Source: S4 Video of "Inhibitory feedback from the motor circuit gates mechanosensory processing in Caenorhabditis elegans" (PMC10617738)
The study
The authors track many freely crawling young adult C. elegans on agarose plates, use computer vision to detect each animal's behaviour, and shine light on individual worms to activate or inhibit chosen neurons. They ask how what the worm is doing (moving forward or turning) affects its response to stimulation of touch neurons and of interneurons associated with backward locomotion.

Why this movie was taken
It is an example of one worm of strain AML17, which expresses the red-light-activated channel Chrimson in interneuron AVA (rig-3 promoter; also some pharyngeal neurons). Light was triggered automatically when the onset of a turn was detected; in these experiments it covers the whole body for 3 s. The worm is grey-white on black. Green dot: head. Green line: body centreline. Yellow line: path of a point midway along the centreline over the past 10 s. Red: area lit by red light. A text label at top left names a behaviour ("Forward" in the first and last frames). Single panel, 201 frames; frame interval and scale not given.

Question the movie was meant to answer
What does a worm do when AVA is activated just after a turn begins?

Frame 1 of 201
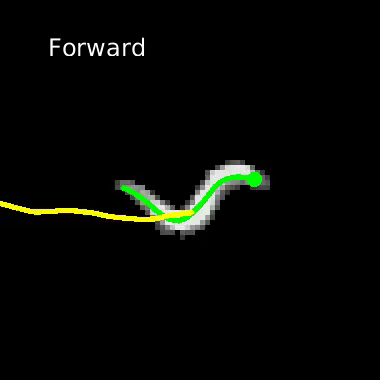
The worm is crawling forward with its backward-driving circuit presumably quiet. Its body holds a shallow S-shaped wave, and the midbody's path over the past 10 s trails out behind the tail as a nearly straight, gently rippling line, so this has been a sustained run without a reversal or sharp turn. No red light falls on the animal, so this is its unstimulated state.

From other work, C. elegans lies on its side and crawls by alternately contracting dorsal and ventral body-wall muscles. In forward runs, B-type motor neurons, supported by interneurons such as AVB, pass bends from head to tail. AVA instead drives A-type motor neurons, which send the wave from tail to head and back the worm up; touch neurons feed into this backward pathway. Turns use head and neck motor neurons to make a deep bend that reorients the animal.

Here AVA carries Chrimson, a cation channel that should depolarise it in red light, bypassing the touch neurons. Triggering it at turn onset asks whether AVA activity can override a turn and force a reversal, or whether the turning state blocks its output. Pharyngeal neurons also express the channel, so AVA is the main target but not the only one.

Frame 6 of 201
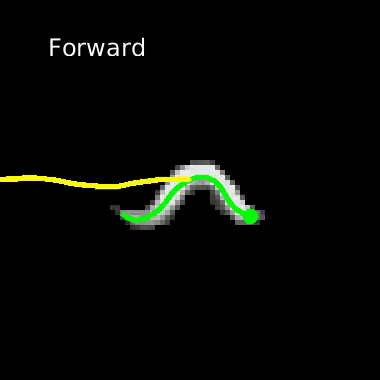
The worm keeps crawling forward, driven by bends that start at the head and travel toward the tail. The head swings steadily to the other side, and by the end its tip is starting to level off, the first sign of the next opposite bend. The bend that lay just behind the head is now at midbody, and the bend that was at midbody has moved into the tail. The body has nearly inverted its shape, so this is close to half an undulation cycle. The bends shift back along the body by about as much as the animal advances, so the body grips the agarose with little slip.

This head-to-tail order supports the earlier inference of forward drive. Probably B-type motor neurons relay each bend by sensing curvature in the segment ahead, as shown in other work, while AVA and the A-type motor neurons contribute little. The head swing is ordinary undulation, with no deep reorienting turn yet, and no red light has been triggered.

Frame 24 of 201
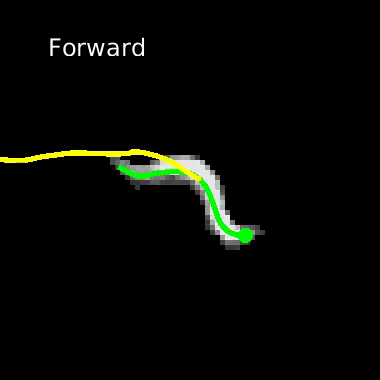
The worm veers while still crawling forward, because one head bend is deeper and held longer than the opposite one before it. The head first swings to one side, and that bend flattens as it passes toward midbody. The head then bends strongly the other way until it points nearly across the old course, and its tip finally begins to curl back. The deep bend is passed rearward to the midbody, whose path now curves onto the new heading. Head-to-tail wave order continues, with about one full undulation completed and no reversal.

This looks like steering laid over the forward rhythm. In other work, head and neck motor neurons such as SMB and SMD set head-bend amplitude, so uneven drive to dorsal and ventral muscles probably biases this cycle; which side is which cannot be told here. The change arises without red light, so it is spontaneous. The bend probably did not meet the turn detector's criterion, as the worm is still classed as forward.

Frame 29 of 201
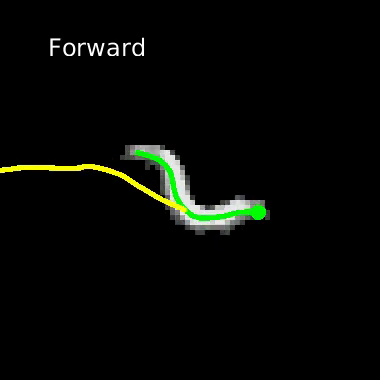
The worm answers its deep bend with an opposite one and keeps going forward, so the deep head bend was not the start of a sustained turn. The head's sideways swing stops, then the head curls back past the old course line, and its tip now begins to level off. The deep bend has moved from midbody into the rear half and the counter-bend from the neck toward midbody, again in head-to-tail order. The head now points nearly along the original course, but the midbody still travels obliquely along the line the deep bend set, so the path has really veered even though the head has swung back.

Probably the head motor circuit has switched dorsoventral sides while B-type neurons relay the bend rearward. Stretch feedback could help time that switch, but it cannot be tested here.

The rear body lies beside the midbody's path, so my low-slip inference is less secure, unless the track is smoothed. There is still no red light, so AVA remains unstimulated.

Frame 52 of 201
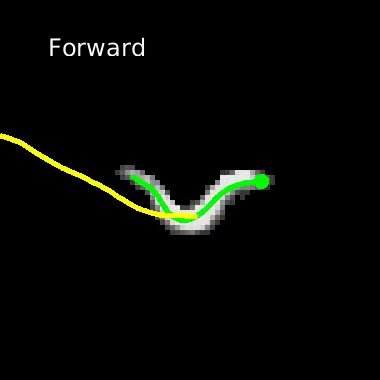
The worm steers by a second strong head bend to the same side as the earlier one, then swings back, all within forward crawling. Its advance first slows almost to a pause for a few frames, with the existing bends nearly still, before the head dips until it points across the course, curls round into a deep opposite bend, and levels off. That opposite bend passes from the head through the neck to midbody, while the bend before it moves into the tail, so drive still runs head to tail, as expected if B-type motor neurons are relaying it.

The midbody keeps to the oblique course for nearly this whole cycle, which supports a real, gradual change of heading rather than one large undulation. The path is only now flattening, as the deep counter-bend reaches midbody. Probably the head circuit's dorsoventral bias is shifting between cycles, perhaps through SMB, which sets the amplitude of the sinusoid in other work (PMC4549117), and SMD, which steers the head (PMC6010301). The brief lapse shows that forward drive can weaken on its own without a reversal following.

No red light has come on, so these large head swings occur without AVA stimulation and do not count as a turn onset.

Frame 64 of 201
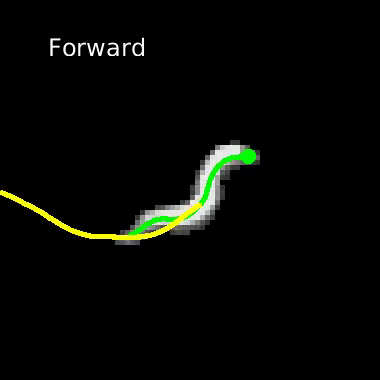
The worm now steers to the opposite side, still during forward crawling, because two deep bends on the same side follow each other with only a shallow opposite bend between them. The deep bend at midbody travels out through the tail. The head meanwhile whips round quickly to form a second one, points almost across the course, then curls back. That bend has reached the neck and midbody, and the shallow one is now in the rear half. The midbody's path shifts from its old oblique line through level to a climb on the other side, and nearly one full undulation has passed.

Probably the dorsoventral bias in head and neck motor drive, perhaps through SMB and SMD, has changed sign since the earlier veer, while B-type neurons relay each bend rearward. A single snapshot of the head would look like a turn, but its prompt return suggests a large steering swing. The worm is still classed as forward and receives no red light, so this is spontaneous behaviour without AVA stimulation.

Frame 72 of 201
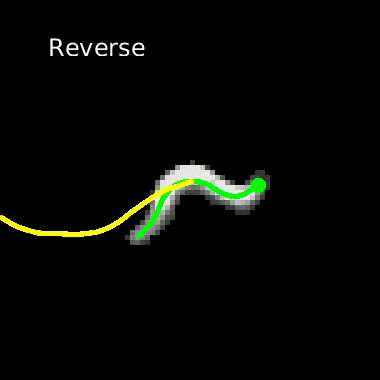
The worm stops advancing and is now classed as reversing, without red light, so this switch is spontaneous. Up to the last moment, bends still travel head to tail: the deep bend moves from the neck to midbody, the one ahead of it leaves through the tail, and the head dips across the course, then curls back. Posture and position then barely change as the label switches. The body looks stalled, with no tail-to-head wave or retraced midbody path yet visible; the label alone indicates backward movement.

In other work, natural reversals accompany a rise in AVA activity and a fall in forward interneurons such as AVB, handing drive from B-type to A-type motor neurons. That handover is probably beginning here, and the pause would fit the two programmes briefly balancing. The head's return supports reading its earlier large swing as steering, not a turn. Any reversal now belongs to the worm's own behaviour, not the stimulation test.

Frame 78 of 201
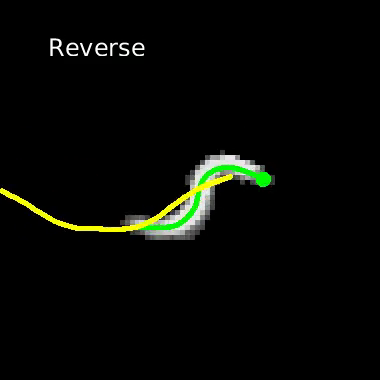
The worm is now truly backing up, with its bends running from tail to head. The tail curls into a new bend that grows into the rear half, the bend at midbody moves forward to the neck, and the old head bend disappears off the tip. This is roughly half an undulation cycle. The midbody has withdrawn along its own recent path, whose furthest point now lies ahead of it near the neck, and the tail settles onto the track made on the way in. Because the bends move forward along the body by about as much as the animal retreats, slip looks small.

This wave order is what A-type motor neurons produce in other work, so the handover suspected at the stall has probably happened, with AVA naturally active and the forward circuit suppressed. The head does not lead this wave; it mostly follows the body. No red light has fallen on the worm, so this is an unstimulated reversal, a useful comparison for any later AVA-driven one.

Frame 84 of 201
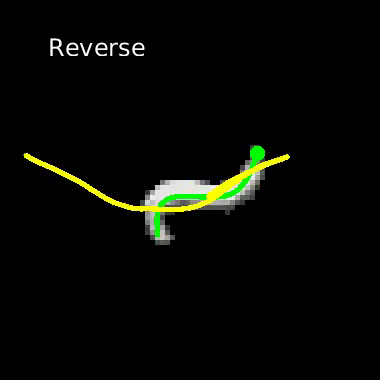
The worm sustains its reversal, sending another half-cycle of bending from tail to head at about the pace of the previous one. The trough-like bend in the rear half moves forward to the neck, and the opposite neck bend runs out through the head. Behind them a new tail bend starts shallow, then deepens quickly until the tail points almost straight across the old track. The midbody keeps backing along its own path, so this wave still produces retreat.

The tail leads, which fits A-type motor neurons under AVA drive. In other work these neurons can also generate rhythm themselves, and the rearmost ones, such as DA9 and VA12, probably help to start each bend here. The head's large swing is the late arrival of a body bend, not necessarily a turn.

The tail now crosses the track it had settled onto, so the rear body is not strictly retracing its way in, and the retreat may veer. Still no red light: AVA's activity here is presumably natural.

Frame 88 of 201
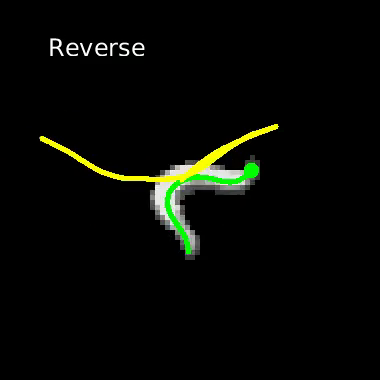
The worm keeps reversing, but a deep tail-born bend is now steering the retreat off the old track. That bend deepens first, folding the tail back toward the head's side, then moves forward until it lies just behind midbody. The neck bend moves into the head and flattens, so the head stops pointing sharply across the course. Finally the tail tip starts to bend the opposite way, the first sign of the next wave. The midbody still backs along its own path while the rear body runs well to one side, which supports the veer suspected in the last note.

Retreat and wave movement are quicker early, then slow. Probably A-type motor neurons still drive the wave, with stronger drive to the muscles on one side during this cycle. The slowing could mark weakening backward drive, or simply the cost of passing a tight bend. The worm is still classed as reversing and unlit, so this deep bend is neither a detected turn onset nor a Chrimson effect.

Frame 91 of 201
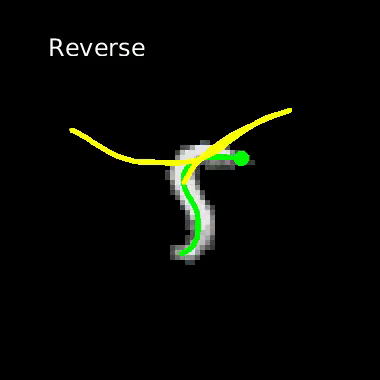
The worm keeps backing up, and its midbody has now left the track it made on the way in, so the deep bend has redirected the reversal. The midbody slides through that bend, which passes from just behind it to just ahead of it, moving toward the neck while staying nearly fixed on the agarose. The tail's opposite bend deepens into a hook and spreads into the rear half, and the old head bend runs out, leaving the head almost straight as it is drawn backward.

Retreat is steady rather than fading, so the slowing in the last note more likely reflected passage of the tight bend, or a brief lapse, than the end of backward drive. A-type motor neurons, presumably with AVA naturally active, are probably still launching bends on alternating sides from the tail. Unequal dorsoventral drive in the previous cycle could explain the new direction. No red light has come on, and no turn has been called.

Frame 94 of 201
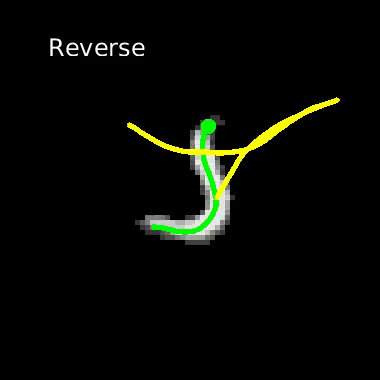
The worm keeps reversing, and the tail's new opposite bend is swinging the retreat back roughly parallel to the old track. The tail hook lengthens into a long arm running almost at right angles to the midbody, and its curve moves into the rear half. The neck bend runs forward into the head and opens out, so the head finishes nearly in line with the front body. Midbody retreat is fairly even, so backward drive shows no sign of fading.

This is the tail-to-head order expected if A-type motor neurons are alternating sides with AVA naturally active. The head's straightening is probably the body wave leaving, not a turn command.

Measured against the fixed track, the middle and neck also slide sideways toward the tail's side, so the low slip I inferred earlier does not hold here. The veer also now looks partly like one large undulation that shifted the path sideways. No red light has come on.

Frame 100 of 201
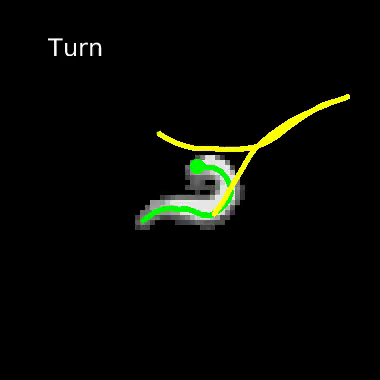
The worm ends its reversal and goes spontaneously into a turn, curling its head deeply back toward its own rear body. At first the midbody still backs up and the tail tip starts an opposite bend, but retreat then stops while the head keeps curling. The head bends to the same side as the persisting midbody bend, so the front half closes into a hook, with the head tip approaching the rear body. Because that midbody bend stays in place, the new curvature seems to be added at the head rather than delivered by the tail-born wave.

A reversal followed by a deep head curl looks like the start of an omega turn. In other work, AVA activity falls at this transition, and SMD and RIV help drive a usually ventral head bend. That probably happens here, making the inner side ventral, though the image cannot show it.

The detector now calls a turn, but no red light is visible, so AVA is not yet stimulated.

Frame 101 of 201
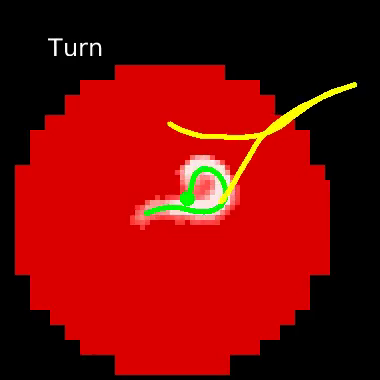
The worm receives its first red light just as its spontaneous turn is closing, so Chrimson should now start depolarising AVA while the turning circuit is already engaged. The light covers the whole animal, so the pharyngeal neurons that carry the channel are also exposed. The head has curled further to the same side and now meets or nearly meets the rear body, turning the hook into an almost closed loop. The midbody and tail hardly move against the old track, so there is neither retreat nor forward escape, and the new bending is confined to the front. Some of the head's apparent jump may come from the centreline now following a faint nose tip it missed before.

Chrimson opens within milliseconds, but muscle response to AVA takes longer, so this tightening is probably the momentum of the turn itself, perhaps with SMD and RIV still driving the inner-side muscles. No reversal is visible yet, but it is too early to say whether turning blocks AVA's output.

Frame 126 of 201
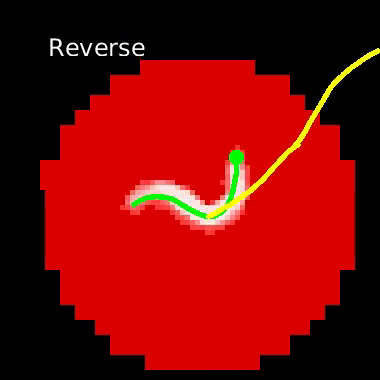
The worm abandons its turn and backs up while AVA is lit, so in this animal an engaged turn did not block backward output. The near-closed loop opens within the first few frames of light, as the head draws away from the rear body and the tail forms a new bend. That bend travels forward to midbody and out through the head, followed by an opposite one that reaches midbody, while the midbody retreats steadily. The deep turning bend leaves through the head ahead of them, so the turn is unwound rather than completed by a forward exit.

Chrimson-depolarised AVA is probably recruiting A-type motor neurons, and the turning drive, perhaps from SMD and RIV, is lost or overridden. The half-cycles look slower than early in the spontaneous reversal, so the drive is not obviously stronger.

The worm was reversing just before it turned, so a spontaneous relapse remains possible; the prompt change after light onset favours AVA, though pharyngeal neurons were lit too.

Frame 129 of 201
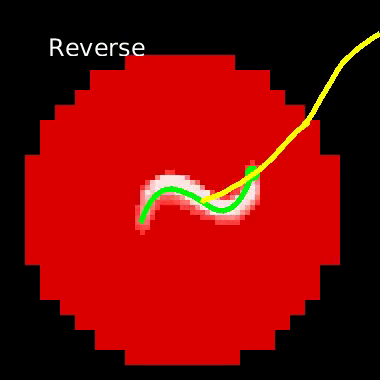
The worm keeps backing up under red light, so AVA activation is sustaining, or at least accompanying, a continuing reversal rather than a brief interruption of the turn. The midbody retreats fairly evenly, sliding out of the bend it sat in; that bend now lies in the front half, while the crest behind it sharpens. The tail holds still briefly, then swings quickly to the side, extending that rear bend. The head is drawn back steadily and points less sharply across the path.

Curvature thus still grows at the tail and leaves through the head, as expected if lit AVA keeps A-type motor neurons active. In other work AVA is coupled to these neurons by gap junctions and chemical synapses, so steady depolarisation could permit a rhythm that they generate themselves.

Both bends also shift sideways toward the side the tail swings to, so grip is imperfect. No renewed head curl appears, so the turn has not resumed during this part of the light.

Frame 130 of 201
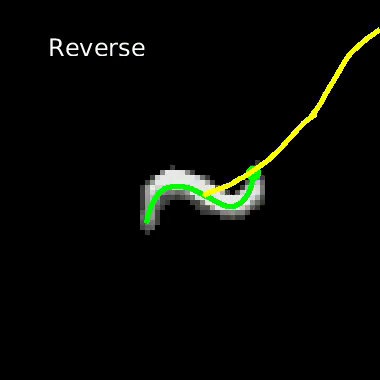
The worm is still backing up in the first frame after the red light goes off, so the reversal outlasts the stimulus, at least briefly. The midbody slides a little further back beyond its recent path and the head is drawn down into the front bend. That bend stays nearly fixed on the agarose, while the tail keeps swinging to the side and sharpens the rear bend. Backward drive has not visibly faltered.

The light was on for 29 frames, and with a 3 s pulse that makes each frame about 0.1 s. The turn's opening within the first few lit frames was thus a response within a few tenths of a second, which fits direct AVA drive.

Chrimson channels should now be closing, and AVA's imposed depolarisation should start to fade. One frame is too short to show the effect: bends already under way in muscle would continue anyway. Whether AVA and the A-type motor neurons now sustain the reversal on their own, or the interrupted turn returns, remains to be seen.

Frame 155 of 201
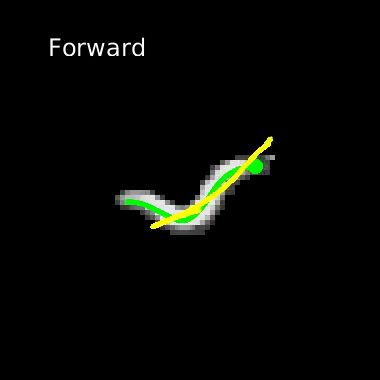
The worm gives up its reversal soon after the light ends and crawls forward, so backward drive did not persist for long without Chrimson stimulation. For about the first two or three frames the midbody still edges back and the tail swings further aside, and the worm is still classed as reversing. Around the fourth frame, some 0.4 s after light-off, the motion and the label both switch to forward: the head lifts and the tail begins to be pulled in. By about the eighth frame the advance is clear. The front bend stays nearly fixed on the agarose as the body slides through it into midbody, while the head starts an opposite bend. Advance is quick, almost stops briefly, then resumes.

Probably AVA repolarises as the channels close, freeing AVB and B-type motor neurons to restore head-to-tail drive. The timing fits loss of stimulation, but the spontaneous reversal lasted about as many frames, so a natural end is possible.

That reversal ended in a deep head curl; this one passes straight to forward crawling close to its own track. The interrupted turn has not returned.

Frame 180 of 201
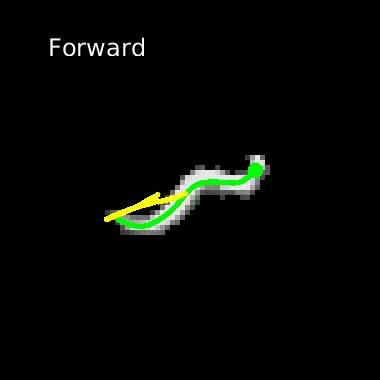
The worm keeps crawling forward but weakly, as if the forward circuit regains control without full drive. Over these 25 frames the midbody gains only about a quarter of a body length, nearly stalling partway before it speeds up at the end. The bend at midbody moves into the rear half and the head's bend reaches the neck, less than half a cycle, with most of that movement near the end; before the light, a full cycle took roughly 13 to 20 frames.

The head meanwhile dips, lifts, dips again and finally curls up, outpacing the body. Probably head motor neurons such as RMD and SMD are driving these swings while AVB and B-type drive is still low, perhaps from lingering AVA inhibition or ordinary slow crawling. In other work SMD activity follows head bending during forward movement (PMC11326294). The path also leaves the reversal track at a shallow angle. No turn has resumed.

The drawn path covers only about 60 frames, which does not fit both its stated 10 s and the 3 s light pulse. The pulse is probably the safer clock, so I keep 0.1 s per frame, and this slow stretch lasts about 2.5 s.

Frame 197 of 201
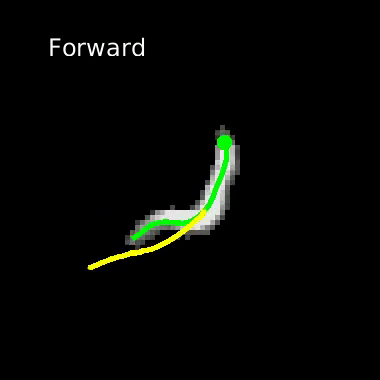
The worm steers sharply to one side during forward crawling, about 60 frames after the light ended, with no return to reversal or full turn. The head first curls deeply, partly back on itself, then unfolds and bends the other way. The deep bend passes into the neck and settles at midbody, the crest that was there moves into the rear half, and the old trough leaves through the tail. That order is again what B-type motor neurons produce when relaying bends rearward.

The opposite head bend stays shallow and fades near the neck before the head curves again to the original side, leaving the front half almost across the old course. Probably head motor neurons such as SMD and SMB are biased to one side, making this graded steering.

The midbody gains roughly another quarter of a body length, quick at first, then slow. Slowing this late after light-off makes ordinary irregular crawling likelier than the lingering AVA inhibition I suggested.

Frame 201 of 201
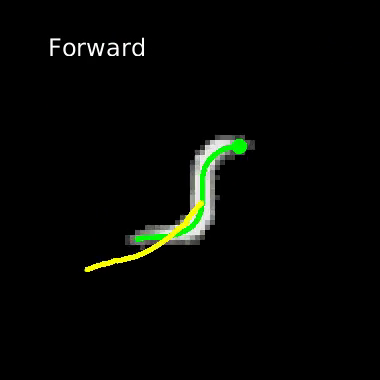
The worm answers its sharp steering bend with a firm counter-bend and picks up speed, so forward drive is intact as the movie ends. The head swings from nearly across the old course back to roughly along it, and this new bend deepens and spreads into the neck. The earlier bend slips slightly behind midbody while the rear crest flattens toward the tail, so waves still run head to tail. The midbody gains about a tenth of a body length in four frames, faster than its recent average, as it follows the bend onto a steeper path. Head motor neurons such as SMD have probably switched sides; whether a lasting change of heading follows is not shown.

Overall, in this worm, lighting AVA just after turn onset was followed by a prompt reversal that ended soon after light-off, and the turn never resumed. That fits AVA overriding the turn, but one trial without an unlit control cannot show how reliably.

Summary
C. elegans crawls by passing dorsoventral bends along its body. In other work, AVB and B-type motor neurons send them head to tail for forward movement, while AVA and A-type motor neurons send them tail to head for backing up. This worm crawled forward from frame 1 to about 71, steering by uneven head bends and nearly pausing near frames 29 to 33. Without light, it stalled at frame 72, then reversed, its tail-born bends carrying it off its old track. Retreat stopped near frame 96, and by frame 100 the worm had curled its head toward its rear body, as in the start of an omega turn. Red light covered it from frames 101 to 129. The loop held for about four lit frames, then opened, and tail-to-head waves drove a steady retreat. After light-off at frame 130, backing ended within about three frames, forward motion began at about frame 134, and it was clear by 138. It was irregular at first and stronger by 201. The 3 s pulse implies about 0.1 s per frame. The drawn path spans about 60 frames, which does not fit 10 s at that rate, but the pulse is probably the safer clock: companion movies show the same 29 to 30 lit frames, and one frame in three from the earlier instrument's 30-per-second camera (PMC8827482) would give that interval.

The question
When AVA was lit just after turn onset, this worm abandoned the turn about 0.4 s later and reversed for the rest of the light. The movie answers partly: the behaviour is clear, but its cause is not proven. Frames 100–104 show the closed turn, 105–126 its opening and the retreat, 129 the sustained reversal, and 130–138 its end after light-off. The timing at both ends fits Chrimson-depolarised AVA driving A-type motor neurons despite the turning state. In a companion movie, another worm had its touch neurons lit at turn onset after a spontaneous reversal; its head slid past its rear body and it left forward. That contrast suggests the turning state blocks touch input upstream of AVA's output. However, it compares single animals of two strains, this worm had just reversed spontaneously, pharyngeal neurons also carry the channel, and there is no unlit control. One animal cannot give a response probability.

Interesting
1. The spontaneous reversal ended in a deep head curl, but the lit reversal passed straight to forward crawling (frames 130–155). The turning programme may have been reset, or abrupt loss of AVA drive may not recruit SMD and RIV, which other work links to turns at reversal end (PMC11326294). Confidence is low, since natural reversals can also end without turns. Test: image SMD and RIV calcium while ending AVA stimulation abruptly or gradually.

2. Backing ended about 0.3 s after light-off, so AVA's backward drive may need continuing input rather than sustaining itself. In a companion movie, a touch-evoked reversal that began late in its light outlasted it by about 13 frames and ended in a turn, so the whole reversal circuit may sustain what AVA alone does not. Confidence is moderate to low, because the spontaneous reversal here lasted about as long as the lit one. Test: vary pulse length, include animals without retinal, and ask whether reversal length follows the pulse.

3. From frames 155 to 180 the head dipped and lifted repeatedly while body bends hardly advanced until near the end, so head and body rhythms may be loosely coupled as forward drive recovers. Confidence is low; ordinary slow crawling could look the same. Test: compare head and body bending frequencies after lit and natural reversals, with AVB and B-type motor neuron imaging.

